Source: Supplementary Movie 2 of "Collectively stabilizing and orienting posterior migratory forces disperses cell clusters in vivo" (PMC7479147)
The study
The authors use two-photon imaging of living Drosophila embryos to study the behaviour of primordial germ cells (PGCs), which at this age sit as a group of about 30-40 cells inside the embryo, surrounded by the endoderm. They compare wild-type embryos with embryos lacking the receptor Tre1.

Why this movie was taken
It is part of the basic description of wild-type PGCs, covering roughly stage 9 to stage 10 of embryogenesis. The PGCs express lifeact-tdTomato, a marker of F-actin, from the nanos promoter; it is shown in pseudocolour, with dark meaning low and bright yellow to white meaning high intensity. There is one panel, a cropped single Z plane. Cyan outlines, added by the authors, mark the PGCs being followed; two are outlined in the first frame. No other structure is labelled. The printed clock runs from 0 to 46 min over 24 frames, so about 2 min per frame. No scale bar is visible.

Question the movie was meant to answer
How do the shape, position and F-actin distribution of individual wild-type PGCs behave over this period?

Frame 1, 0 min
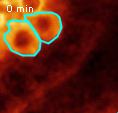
Primordial germ cells (PGCs) form at the posterior pole of the Drosophila embryo and are carried inside during gastrulation, ending up as a cluster within the pocket of the posterior midgut endoderm. From other work, they then loosen from one another, polarise and cross this epithelium toward the mesoderm, and the G-protein-coupled receptor Tre1 is needed for that exit. Force for shape change and movement comes from cortical actin and myosin, so lifeact-tdTomato should show whether each cell's F-actin is even or concentrated on one side. The movie asks when, and in what form, wild-type cells become motile.

At this point the two followed PGCs are still part of the cluster. They press against each other along a broad, nearly straight contact and abut other strongly labelled cells, presumably PGCs too, on their inner side. Their free sides are smoothly rounded, without an obvious protrusion, and face dim tissue that is probably endoderm, where the germline-driven reporter is weak. Lifeact fills the cytoplasm and leaves the nucleus dark, much of it probably unbound probe. It is slightly stronger on the cluster-facing side of one cell, but the drawn outlines cover the cortex, so I would not yet call either cell polarised.

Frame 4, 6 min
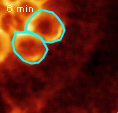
Both PGCs have begun to concentrate F-actin at particular parts of the cortex, although neither has left the cluster. In the lower cell, a lifeact-rich cap on the free side is present by 2 min and persists. The upper cell brightens first on its cluster-facing side, then at 4 min has a small lifeact-rich bulge on its free side; by 6 min the bulge is gone and a crescent of signal lines that margin. Such a brief bulge could be a bleb or a short actin-driven protrusion, and 2-min sampling cannot separate them.

By 6 min both cells also have a bright patch on the cluster-facing side, near where they meet, so F-actin is enriched at two ends rather than at one committed front or rear. Local assembly or cortical flow could produce this. Both cells lengthen briefly at 4 min and are back near their starting proportions by 6. They keep their broad contact, but the lower cell slides around its partner, moving outward by about a third of a cell diameter while the upper cell stays almost in place. The pair is therefore rearranging within the cluster rather than only being carried by the tissue, though the lower cell may be pushed by its neighbours and this is not yet migration away.

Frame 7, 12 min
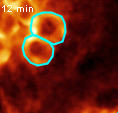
The two PGCs are tipping from two-ended F-actin enrichment toward one dominant side, the one facing the cluster. Lifeact stays concentrated there in every frame, peaking in the lower cell at 10 min and lining much of the upper cell's cluster-facing margin by 12 min. The free-side signal is less durable: the upper cell's crescent is still clear at 10 min but faint by 12, and the lower cell's cap has weakened too.

From other work, migrating PGCs accumulate contractile and adhesion proteins at the rear, so this side is probably an emerging rear, where cortical flow could gather actin. Adhesion-linked actin is an alternative, and lifeact does not show myosin. At 10 min the upper cell narrows toward the cluster, then rounds up by 12, as if a attachment had been pulled and released. Dimmer space now separates the lower cell from its nearest inner neighbour, although that neighbour has also changed in this plane. The pair remains in contact, so separation is at most beginning.

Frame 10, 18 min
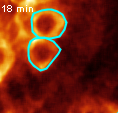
The two PGCs now diverge: the lower cell keeps its polarity while the upper one loses it. The lower cell holds a lifeact-rich patch on its cluster-facing side, near the contact, in every frame. That persistence fits a stabilised rear, though adhesion to its partner could also anchor actin there. Its free-side cap is clear again at 14 min, so the opposite end is not yet silent. In the upper cell the cluster-facing crescent weakens from 14 min on, when a separate lifeact-rich patch shows on its free side, and by 18 min signal is more even, with a broad band on the free side; a shift in focal plane may contribute. From other work, PGCs can make brief crescents of F-actin and myosin that do not travel or lead to movement [PMC9473612], and the upper cell's patches could be of that kind.

By 18 min the lower cell has become angular, with one lifeact-rich free corner and one dim one. The dim corner could be a young bleb, but it appears in only one frame. The shared contact has shortened by over a third, mostly between 12 and 14 min, and has swivelled as the lower cell continues around its partner. The lower cell's small outward shift is no larger than that of the nearby cluster, so the pair is loosening at its contact but has not separated.

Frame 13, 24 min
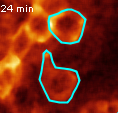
The lower PGC is breaking away from its partner and becoming motile, with its long-lived F-actin patch ending up at the rear. By 20 min it has elongated, a narrow gap replaces the shared contact, and lifeact fills a thick cap on its cluster-facing end. Its body and nucleus then advance while that end lags, tapering by 22 min and forming a thin tail by 24 min with lifeact still at its tip. From 18 to 24 min it gains about one cell diameter of distance from its partner. This supports the emerging-rear reading: rear contraction with lingering adhesion would probably draw out such a tail. The broad front has no comparably strong lifeact, which fits pressure-driven advance but does not prove it. The exit may also be permitted from outside: the authors' depth projection of this embryo (Supplementary Movie 1) places the endoderm's epithelial-mesenchymal transition at about 20 min, and such remodelling makes the midgut wall more permeable to PGCs [PMC13273321].

The lower cell dims as its profile enlarges at 22 min. It dims in the depth projection too, so a focal shift alone does not explain this; spreading of the reporter, a thinner cortex or deeper position could. The upper PGC regains strong crescents on both sides at 20 min, so its even signal at 18 min was transient. By 24 min the cluster-facing patch dominates, yet the cell stays compact beside its inner neighbour, which shares most of its outward movement.

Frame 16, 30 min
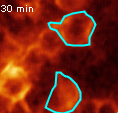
The upper PGC forms its first tail by 30 min, but without advancing, while the lower cell clears its own tail. From 24 to 28 min the upper cell's cluster-facing lifeact crescent persists as the free side fades, giving its clearest single-sided polarity so far. Its body shifts outward over those 4 min, but the inner neighbour moves just as far, so tissue movement can account for it. Between 28 and 30 min its body and front stay in place; the short tail reaches back beyond the former rear margin as the neighbour shifts away, and free-side signal returns. An attachment drawn out by the departing neighbour therefore fits as well as rear contraction, and a tail lying in another plane could also have come into view.

The lower cell's tail is longest at 26 min, over half a cell diameter, thinned to a neck with a small swollen tip, and is gone by 28. It may have retracted, pinched off or left the plane. In other wild-type PGCs of this study a tail can detach and leave a fragment behind, or be retained (Supplementary Movie 3). The distance between the two followed cells hardly changes from 24 to 28 min, so the burst of separation has slowed, and it grows again by 30. Lifeact strengthens on the lower cell's leading side at 28 and 30 min, so an actin-poor front is not a lasting state; actin-driven protrusion and cortex rebuilding after a bleb are both possible. The dim flank at 30 min could be a bleb or the off-centre nucleus.

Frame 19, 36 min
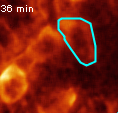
The upper PGC has not simply run on from its first tail: it rounds up, then repolarises and stretches. The tail is gone by 32 min, leaving a compact cell with a small lifeact-rich spot at its free corner. By 34 min lifeact is strongest on the cluster-facing side, and by 36 min cell and nucleus have elongated, with a broad lifeact-rich region behind and a dimmer, narrower leading end pointing toward the lower cell's former side. The rear has barely moved, so most of the change is extension, by about a third of the cell's length in 2 min, probably driven by rear contraction or protrusion at the front.

The lower cell is no longer outlined after 30 min. A lifeact-rich profile remains near its last position. It is probably that cell at 32 min, but in the depth projection of this embryo (Supplementary Movie 1) a second strongly labelled profile appears beside it from 34 min, so I cannot assign it later.

An unmarked cell in the cluster, presumably a PGC, has two opposed actin caps at 32 and 34 min, then mainly one by 36. This resembles the two-ended stage seen earlier.

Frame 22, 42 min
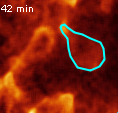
The upper PGC now completes the shape change it abandoned after 30 min: its rear collapses into a lifeact-tipped tail while its body swells ahead, as in the lower cell at 22-24 min. The broad rear narrows to a corner by 38 min, gains a neck by 40 and is a thin tail by 42. The tail tip hardly moves, the front gains little after 38 min, and the formerly narrow leading end becomes broad. Rear contraction probably squeezes cytoplasm forward while residual adhesion holds the tip. Lifeact remains strongest at that tip, with only faint patches near the front, so a strong actin-rich protrusion is not evident, although the outline covers the cortex.

Dim space now separates its body from the nearest inner neighbour, but signal continues just beyond the tail tip, so release is not shown. That neighbour, presumably a PGC, rounds up by 38-40 min, then elongates with lifeact strongest at its outer end; its narrow inner part may include another cell.

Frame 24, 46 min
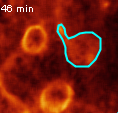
The followed PGC has stalled with its tail still out: it has a motile shape but makes no clear net progress. The tail lengthens and narrows by 44 min and persists at 46 with lifeact concentrated along it, while the body rounds up. By 46 min the body sits slightly nearer the cluster, but the tail tip and the inner neighbour shift the same way, so this looks like tissue movement rather than a retreat by the cell. Continued rear contraction against an adhesion that has not let go would probably hold the cell in this shape. A diffuse lifeact patch near the front at 46 min is too weak and brief to call a protrusion.

Its inner neighbour loses polarity. The outer-end cap is still strong at 44 min, but by 46 the cell is a compact ring with nearly even cortical actin, separated in this plane from the narrow strand behind it. Retraction or a focal shift could explain that. Another presumed PGC near the lower cell's last position, perhaps that cell itself, rounds up too, keeping an actin-rich crescent.

Over the movie, wild-type PGCs alternate between rounding and polarising, and rear actin with a tail recurs in both followed cells. The authors describe this pair as separating and transmigrating through the endoderm. The frames agree in showing both cells move into the dim tissue around the cluster, where the endoderm lies, but its outer border is unlabelled, so I cannot say when or whether either cell completes the crossing.

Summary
Wild-type PGCs start as tightly apposed cells and become motile by concentrating cortical F-actin on one side, then drawing that side into a tail. At 0 min the two followed cells share a broad contact. From 2 to 12 min lifeact collects at opposite ends of each cell, more durably on the cluster-facing side, while the lower cell swings around its partner. Their contact shortens after 12 min. The lower cell becomes angular at 18 min, separates in this plane at 20, and by 24 min is about one cell diameter further from its partner, with a thin, lifeact-tipped tail that is gone by 28. In this same embryo the authors place the endoderm's epithelial-mesenchymal transition at about 20 min (Supplementary Movie 1), so separation coincides with loosening of the surrounding wall. The upper cell is less steady: it loses and regains polarity, has a short tail at 30 min without advancing, rounds up at 32, stretches by 36, then forms a lasting tail at 42-46 min while progress stalls. Contraction at an adherent rear probably drives these changes. From other work, RhoA, its activator RhoGEF2 and myosin II gather at the cluster-facing rear, and cortical actin flows rearward in migrating PGCs [PMC9473612], but this movie shows neither myosin nor adhesion.

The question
The movie answers this partly. Shape is clearest: rounded, apposed cells (0-12 min) become elongated or tailed (20-26 min in the lower cell, 36-46 min in the upper), with reversals between. Both cells move outward, into the dim tissue around the cluster. The lower cell's gain on its partner at 18-24 min is its own movement, whereas most of the upper cell's shift from 20 to 28 min is shared with its neighbour. F-actin shifts from two-ended toward mainly cluster-facing enrichment, which later marks the rear; front signal still appears, as in the lower cell at 28-30 min. The authors describe the pair as transmigrating through the endoderm, but its borders are unlabelled, so completion of crossing cannot be timed here. Two cells in one plane and outlines over the cortex limit generality. The lower cell's fate after 30 min is uncertain, and this wild-type movie does not test Tre1.

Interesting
Tailed cells have dim bodies while rounder PGCs in the same frame keep a bright cortex (24 and 46 min), arguing against bleaching alone. The lower cell also dims in the depth projection of this embryo between 18 and 22 min, so focus alone does not explain it. Motile cells may thin their body cortex, spread the reporter over a larger profile, or lie deeper. Confidence is moderate for the dimming and low for the cause. Compare whole-cell lifeact with a membrane marker in Z stacks.

Polarity is reversible: the upper cell's tail at 30 min is gone by 32, and another forms by 42. A tre1 mutant PGC in Supplementary Movie 4 also tapers and makes crescents but remains in the cluster, so brief polarity is probably not enough. Exit may need rear contractility that lasts and points outward, plus a permissive endoderm. I am fairly sure of the sequence, not the cause. Image myosin and E-cadherin together, activate Rho locally at the rear, and measure polarity lifetime in Tre1 mutants.

Tail outcomes differ: the lower tail has a swollen tip at 26 min and is gone by 28, whereas the upper tail is still present at 46. Other wild-type PGCs in Supplementary Movie 3 either leave a detached tail fragment or retain the tail, so pinching off is a real possibility here, although this plane shows no fragment I can assign. Follow membrane-labelled tails in 3D at intervals of seconds, and reduce E-cadherin to test tethering.

